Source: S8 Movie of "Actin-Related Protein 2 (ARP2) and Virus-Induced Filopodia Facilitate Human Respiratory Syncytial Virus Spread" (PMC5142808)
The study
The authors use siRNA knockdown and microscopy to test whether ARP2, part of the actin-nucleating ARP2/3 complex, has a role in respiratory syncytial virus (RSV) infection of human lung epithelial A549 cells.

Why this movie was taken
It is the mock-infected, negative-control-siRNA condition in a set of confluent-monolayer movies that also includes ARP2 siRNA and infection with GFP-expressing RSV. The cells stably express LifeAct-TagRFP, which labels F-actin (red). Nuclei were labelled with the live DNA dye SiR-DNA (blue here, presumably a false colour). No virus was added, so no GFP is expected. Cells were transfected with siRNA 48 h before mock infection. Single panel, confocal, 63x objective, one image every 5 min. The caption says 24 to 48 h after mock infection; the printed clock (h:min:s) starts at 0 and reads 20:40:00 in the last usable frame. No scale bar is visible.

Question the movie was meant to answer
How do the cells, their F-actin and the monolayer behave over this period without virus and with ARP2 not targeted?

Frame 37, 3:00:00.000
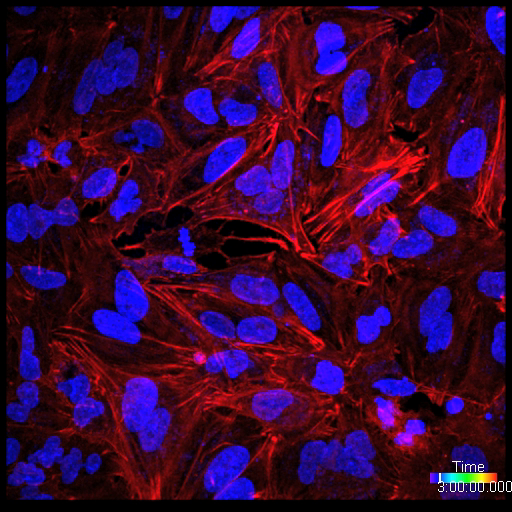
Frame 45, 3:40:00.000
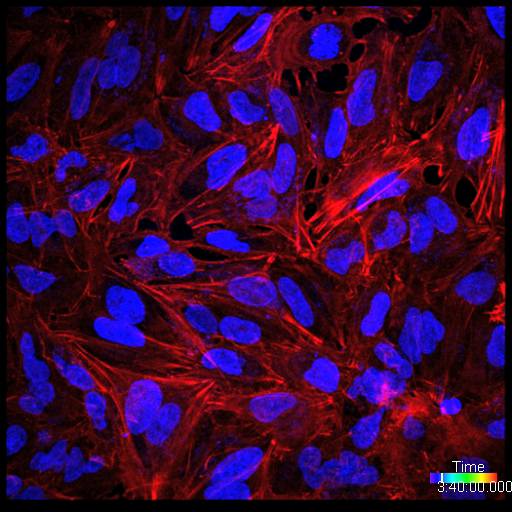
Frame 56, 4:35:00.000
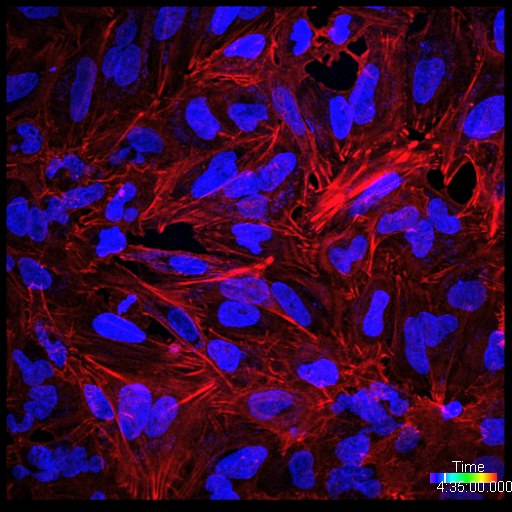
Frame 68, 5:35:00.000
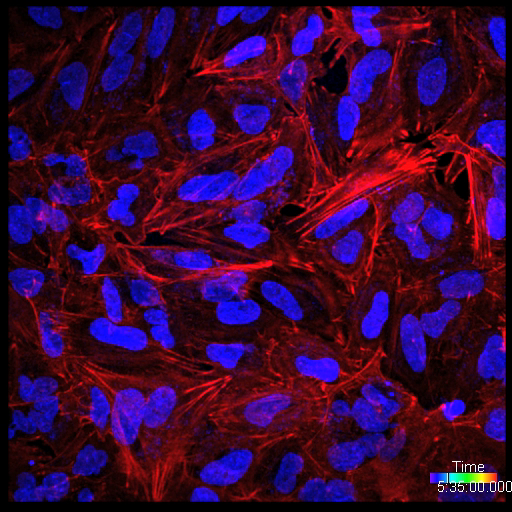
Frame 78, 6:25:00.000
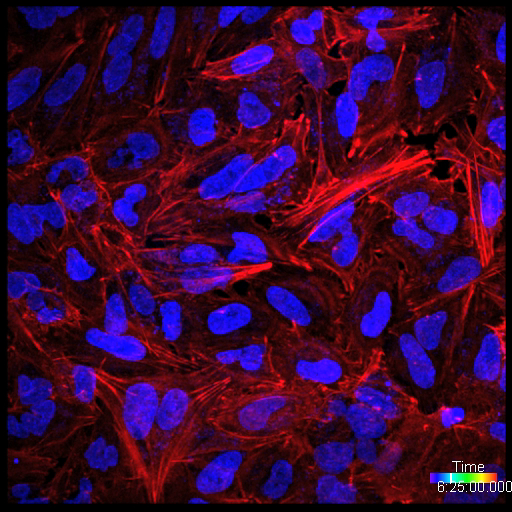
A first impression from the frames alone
The sheet reopens at nearly the same place for about 17 h while the cells around it change. Seen: the mitosis at about 3:00 opens gaps here. Openings are present again at about 4:05-5:35, 7:05-9:35, 11:45 (small), 14:20-15:20 and from about 17:05 to the end. At sampled times they lie within roughly a nucleus length or two of each other. Closure is real in between: no large opening at 12:20-13:30, and closed by about 15:30-15:40. Most other gaps, including the large 8:05 tear, heal without this recurrence. Inference: the site may keep a local weakness, such as a patch of poor matrix, a persistent focus of opposing pull, or a junction that never matured after division. The late hole is lens-shaped with smooth, arched actin rims, which fits anisotropic tension more than passive absence of cells. The notes treat the openings as separate events.

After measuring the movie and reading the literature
Reopening gap in cell sheet is near chance
In one uninfected lung-cell sheet, gaps opened four times near one place over 17 hours, but never at one shared spot, the two main cells beside them stayed the same, and such repeats were no more frequent than random placement of the sheet's own gaps gives.

The claim was that a mock-infected A549 sheet keeps reopening at one place for 17 h while its cells change, hinting at a stored local weakness.

First, what could not be tested: matrix, cadherin and force were not imaged, so no mechanism can be decided here.

The openings are real. Drift is under 5 px, no frames are spliced apart from the bad last one, and the larger holes have almost no red signal. Four episodes occupy the area at about frames 36-73, 86-114, 165-184 and 209-240, with no segmented gap at 117-138 and 186-204. The last is closed or a slit from about frame 240.

Two parts of the description fail. The place is the same only within about a nucleus length: footprints overlap by 0-20% and no pixel opens in all four. The second opening is largely the big tear that the first reader treated as non-recurring. And both main border cells persist: the right daughter of the 3:00 mitosis and the hazy lower cell can be followed by eye from frame 42 to 248. Other neighbours come and go, and only two of four openings lie clearly between this pair.

Is this more recurrence than a leaky sheet gives by accident? I placed the movie's own gap events at random, keeping size, shape and timing. The real maximum was four episodes; shuffles gave a median maximum of five. In six of six settings the site did not exceed the null 95th percentile. In the least favourable setting it equalled it, and 32 of 100 shuffles reached as much. Thirteen events planted at one spot were detected, but power for four or five repeats is low. None of three other confluent movies, S9, S10 and S11, gave a verified site above chance; S9 did exceed its shuffle, but through one mitotic gap plus dark cytoplasm.

The best reading is ordinary gap turnover: mitotic rounding opens the first hole, and separate gaps form later at nearby contacts. I expected nuclear separation to explain the gaps. It fits the last lens (14 to 54 px) but not the third opening, and overall the correlation is weak and not significant (0.28, p=0.19, 24 points). So cells pulling apart remains inference.

The source paper does not describe gaps in mock sheets. Cycles of junction rupture and recovery, spontaneous gaps, and leaks around mitotic cells are in print in endothelial or MDCK sheets. Interest is low.

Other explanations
1. Persistent weakness or poor matrix at a fixed substrate spot. For: 4 openings within about a nucleus length over 17 h. Against: 0 pixels common to all four, B/E overlap 0; count within chance. Needs matrix staining; not available. About 0.04.
2. A contact that never matures after division. For: D was born in the mitosis that made opening A; C and E lie between D and P. Against: only 2 of 4 openings are clearly D-P; B is mostly the tear above D; count within chance; n = 1 pair. Needs E-cadherin imaging; not available. About 0.07.
3. Persistent opposing pull from the left actin focus. For: bright convergent bundles at left for hours and arched rims of the late lens. Against: arched rims also around other gaps (f98-104); force not measured. About 0.04 as the cause of recurrence.
4. Imaging artefact. Against: drift below 5 px, near-zero red in large gaps while neighbours stay in focus. A thin lamella with little actin cannot be excluded for pores and slits. Below 0.03 for the large openings.

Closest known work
Nearest: PMC9675837 (opened in part): HUVEC junctions rupture, form a gap and recover by actin-rich protrusions, and a model has a cell border cycling through adhesion and rupture. Same: repeated opening and recovery of a border. Differs: endothelium, junction marker imaged.
PMC6497229 (opened in part): HUVEC sheets spontaneously form gaps, preferentially at three-cell vertices; frequency and lifetime measured. Differs: endothelium; the passages read do not address return to one site.
PMC11744050 (opened in part): MDCK sheets leak between mitotic cells and neighbours, notably in telophase. Same: mitosis opens the first gap. Differs: no long follow-up in the passages read.
PMC13469578 (opened in part): model of spontaneous holes that can heal. Differs: simulation, one hole at a time.
PMC5142808 (source): no gap analysis in mock cells.
Left as new: only that the same kind of turnover is seen in A549 in one field; no new principle.

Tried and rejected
First segmentation on max(red, blue): blue noise fills late gaps; replaced by low red plus low blue and green. Under that first mask one-block counts at other sites reached 6; not used. Stage drift: rejected. S9 recurrence above its shuffle (places with >=3: 15 against 0-6.6; >=4: 6 against 0-1.6): rejected after inspection as false positives plus a mitotic gap; the same kind of false positive was not audited event by event in the main movie. Nuclear separation as a rule for all openings: not supported (Spearman 0.28, p=0.19, n=24). All 10 literature searches used; none returned gap recurrence at one site in an epithelial sheet.

